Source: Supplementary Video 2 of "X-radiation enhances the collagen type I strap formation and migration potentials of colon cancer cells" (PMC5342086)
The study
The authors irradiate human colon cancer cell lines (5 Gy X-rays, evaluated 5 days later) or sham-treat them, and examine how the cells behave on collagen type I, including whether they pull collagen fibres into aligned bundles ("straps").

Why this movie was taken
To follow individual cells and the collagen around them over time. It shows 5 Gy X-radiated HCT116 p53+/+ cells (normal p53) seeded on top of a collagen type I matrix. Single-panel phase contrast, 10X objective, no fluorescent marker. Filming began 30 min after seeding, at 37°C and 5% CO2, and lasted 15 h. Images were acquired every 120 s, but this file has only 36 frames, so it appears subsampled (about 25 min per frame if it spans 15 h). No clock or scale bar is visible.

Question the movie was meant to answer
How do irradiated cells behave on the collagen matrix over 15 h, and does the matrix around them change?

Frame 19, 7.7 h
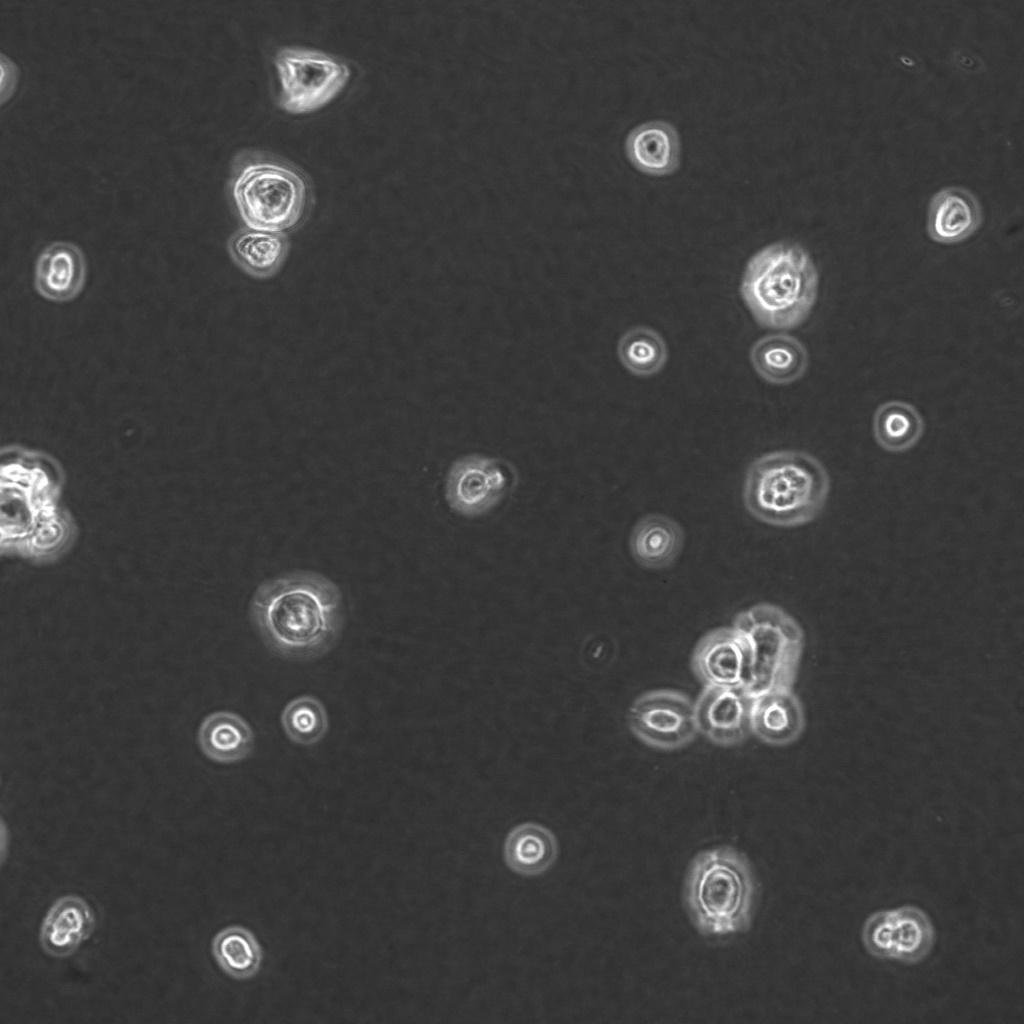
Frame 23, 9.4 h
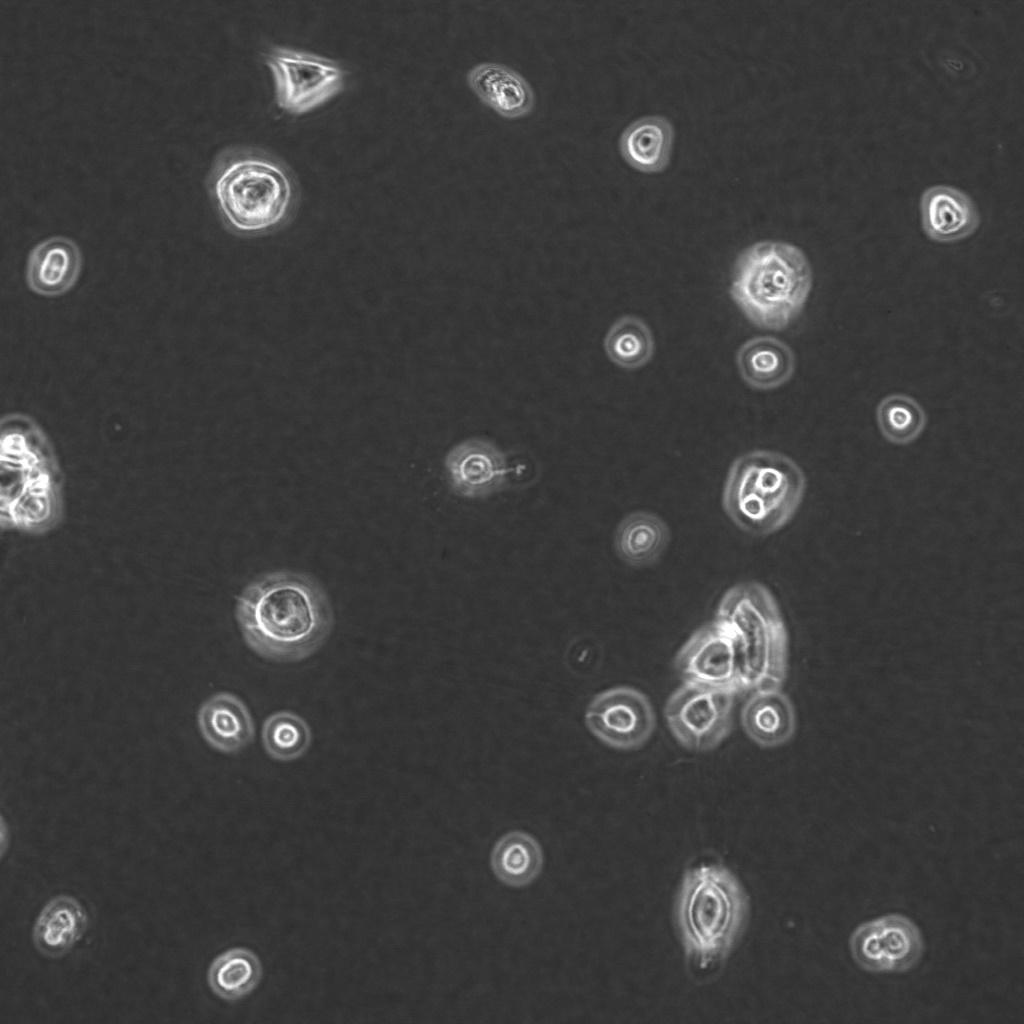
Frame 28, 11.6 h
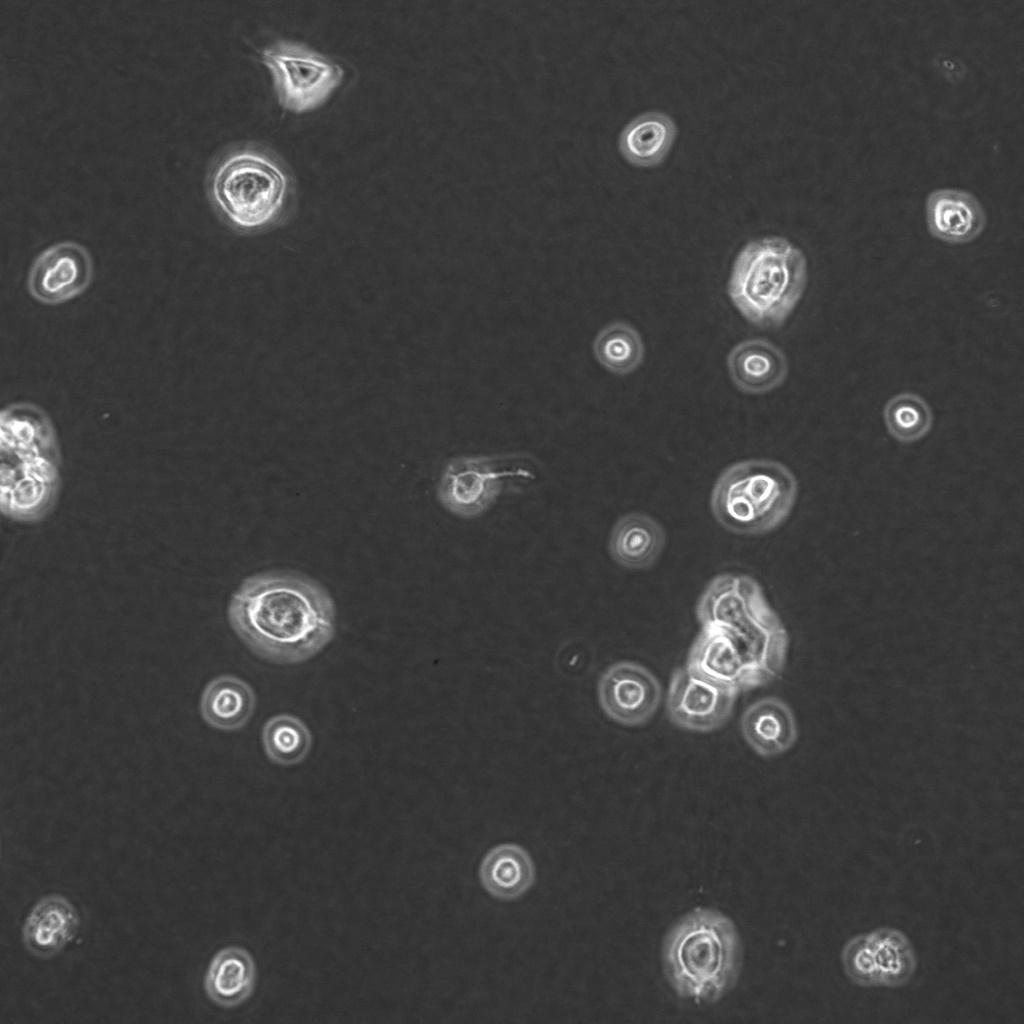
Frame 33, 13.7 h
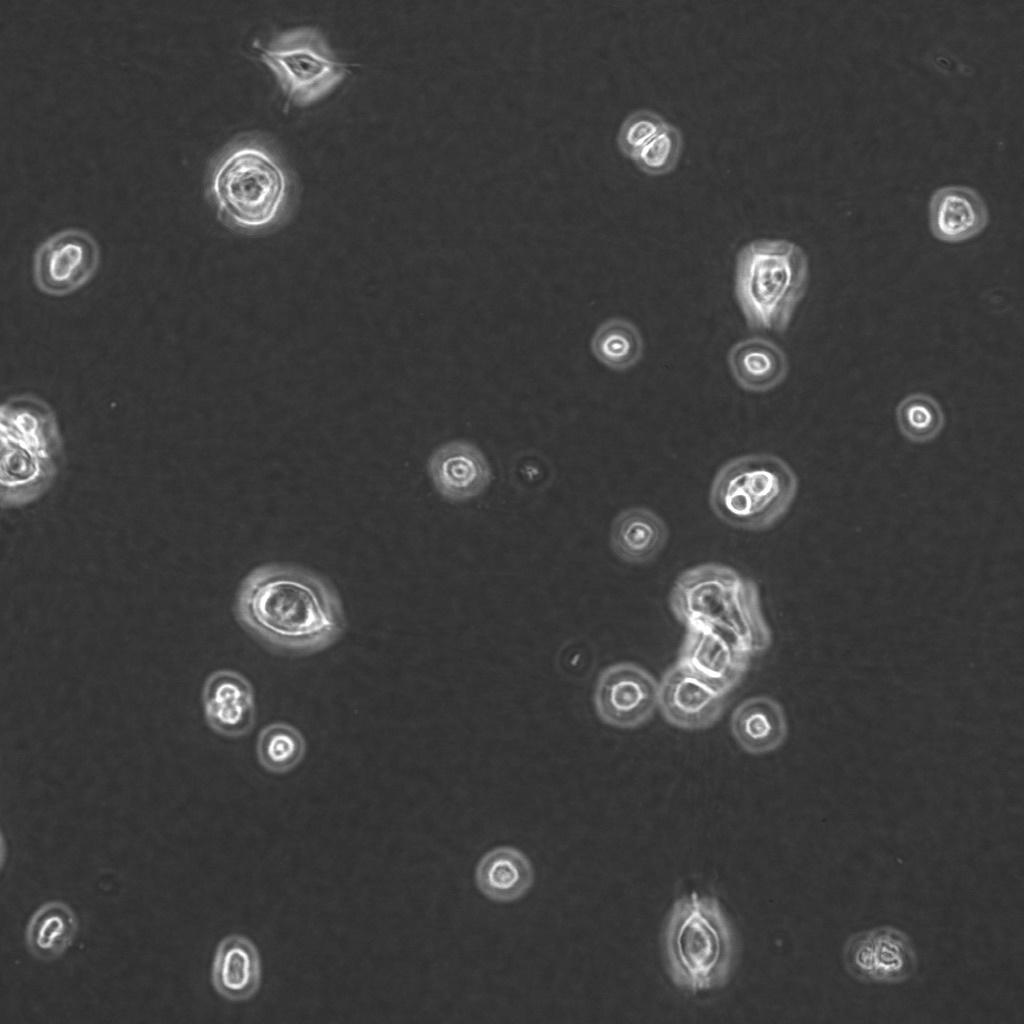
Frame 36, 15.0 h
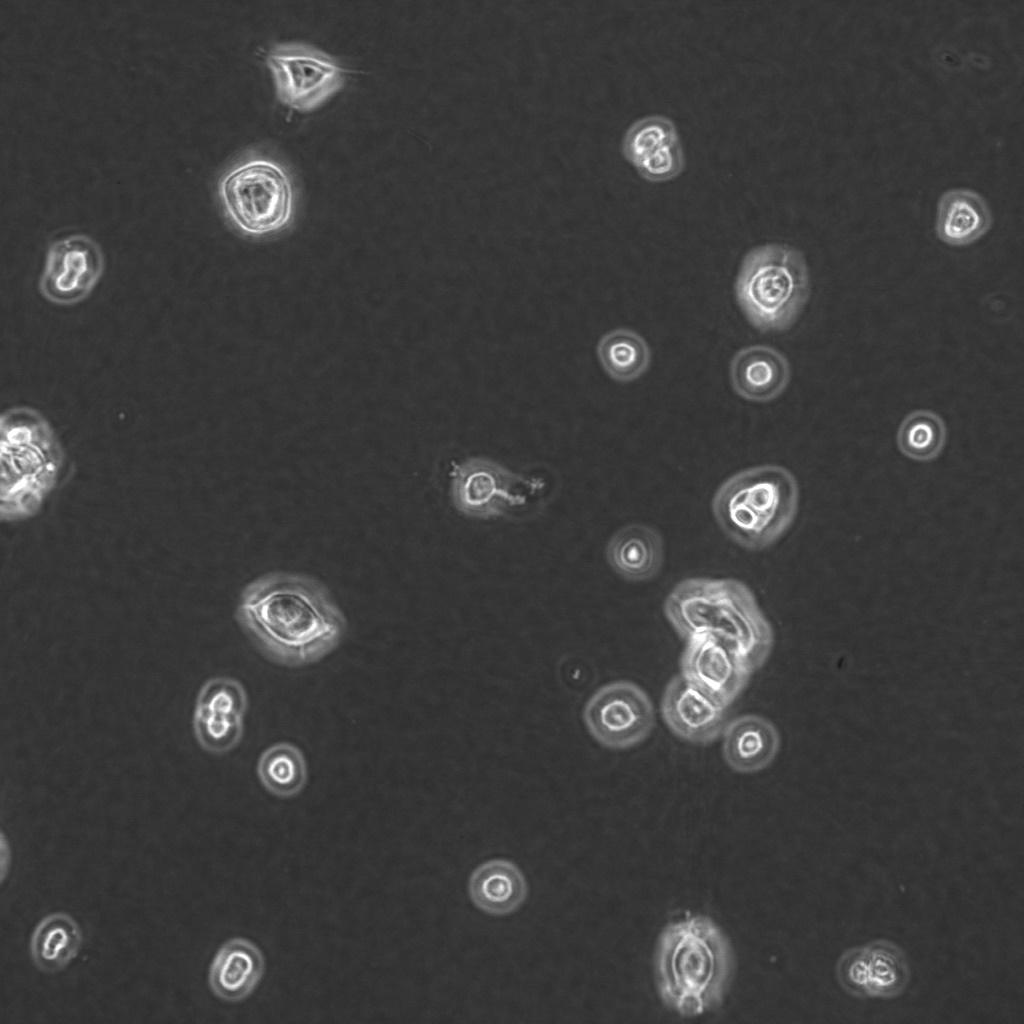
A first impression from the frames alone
Several internal compartments become two lasting bodies in one outline. Seen: a flat granular large cell compacts, shows several rounded compartments at about 7.7-8.1 h, then two bright bodies within one outline from roughly 8.6-9.4 h to 15.0 h. No neighbour is seen disappearing into it, and the small cell nearby stays outside, so newly completed engulfment is unlikely. Inference: merging vacuoles, an abortive multipolar division with regressed furrows, or internal daughter-like cells in a polyploid giant could all produce this.

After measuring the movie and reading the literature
Small compartments in one cell become two
In one irradiated colon cancer cell, several small round compartments are replaced within about an hour by two large round bodies that stay inside the cell for six hours; merging fluid-filled vacuoles are the likeliest explanation, but no dye or DNA marker tests it.

No fluid dye, DNA marker, focus series or full-rate frames are available, so what the bodies are is untested. What follows concerns 1 cell in 1 of 4 movies.

The first reader's observation holds. The large cell above the cluster is granular, gains a rounded compartment at its lower-left edge from about 5.6 h, shows four or five at 7.7 h, one large and about three small at 8.1 h, and two large ringed bodies at 8.6 h. These keep their size and spacing to 15 h, with weaker side compartments beside them. The counts are by eye; an automatic count did not show the fall.

The likeliest reading, at 58%, is that small vacuoles merge into a few large ones. The inner outline hardly changes across frames 19-22 (2,056 to 2,031 px2), so nothing large was added. It shrinks about 9% by the end, so swelling by fluid uptake is not supported. The 4 free small cells nearby stay outside, which argues against engulfment during filming.

Division is less likely but not excluded, at 22%. In 3 of 3 divisions elsewhere in the movie, a smooth bright ring with a dark centre precedes two lobes; the target shows neither. Yet in 1 of those 3 the lobes later share one outline, so failed division may occur here. Brightness helps only partly: body A (113-133) is dimmer than all 6 daughter readings (171-212, 4 daughters), but body B (124-177) overlaps them. Defocus and clipping weaken this test further.

Supplementary Fig. S3B, the better-focused end image of this field, shows one smooth outline with an oval and a U-shaped pale compartment bounded by thin dark rims, and no dense cell inside. That fits vacuoles, though the image is saturated. The paper's text and captions do not mention such bodies. Main Figures 1-5 were not opened as images.

None of the 3 other movies showed the sequence in sampled frames; an irradiated SW480 cell holds inclusions throughout. No effect of radiation can be claimed.

The nearest paper opened describes vacuoles fusing into one giant vacuole in suspended, latrunculin-treated MCF-10A cells. Irradiated HCT116 giant cells are known to bud progeny, which this cell does not do. What is left is an unmarked, similar-looking event in one irradiated cell: a new case of a known kind, of low interest.

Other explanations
1. Abortive or multipolar division, or internal daughter-like cells: about 22%. For: large irradiated cell; bodies about as wide as rounded small cells; B's brightness overlaps daughters; and in 1 of 3 divisions in this movie the two lobes later lie within one continuous outline (frames 18-36), which may be a regressed or tightly adherent division. Against: 3 of 3 dividing cells first show a smooth bright ring with a dark centre, then two lobes; the target shows neither at about 25 min sampling, and the cell in a check never showed ringed internal bodies.
2. Nuclear lobes or micronuclei becoming visible as the cell rounds: about 9%. For: multinucleation is expected after 5 Gy (established knowledge). Against: the rapid change in number; bodies lie at the edge. No DNA marker.
3. Engulfment during filming: about 3%. The 4 free small cells in the crop stay outside in frames 15-23, with no area jump. Engulfment before filming: about 4%; the bodies form during the movie.
4. Focus artefact alone: about 4%. It can explain ring brightness, less easily the new positions while neighbours look unchanged.

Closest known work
Nearest opened: PMC11542918. Suspended MCF-10A cells given latrunculin form small vacuoles that enlarge and fuse into one giant vacuole, shown with membrane and dextran markers. Same: small compartments replaced by large ones. Different: cell type, drug, detachment, and proof. Left as new: only an unmarked, similar-looking sequence in 1 irradiated HCT116 cell on collagen.
PMC12904004 (opened passages): irradiated HCT116 giant cells bud progeny; here the bodies stay inside.
PMC8334289 (opened passages): neosis in irradiated 4T1 giant cells with small cells expelled; not seen here.
PMC7948989 (opened, but only one Methods passage returned; abstract): senescent cells form macropinocytic vacuoles through LY6D.
Abstract only: PMC10669708, wild-type-p53 senescent cells keep a large vacuole after engulfing a neighbour; PMC6169148 and PMC6347595, drug-induced vacuoles in colorectal cells; PMC5343895, radiation-induced multinucleated giant cells.

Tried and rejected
Automatic minima counting did not show a fall in number and does not support the by-eye count. Inner-area segmentation before frame 13 broke up on a dim ring, so the first reader's 'compacts' is not measured. Ring fits at frames 34-36 failed and were redone. Many free-cell fits in a check locked onto halos or had weak rings; only the 6 readings (2 cells) with ring values above 220 are used as controls. Daughters were measured in 2 of 3 divisions, some readings with ring fits at the search limit or uneven overlap. The crops of checks cut off the cell. Other large cells inspected in the main movie did not show the sequence; one passing cell has a single ringed inclusion.

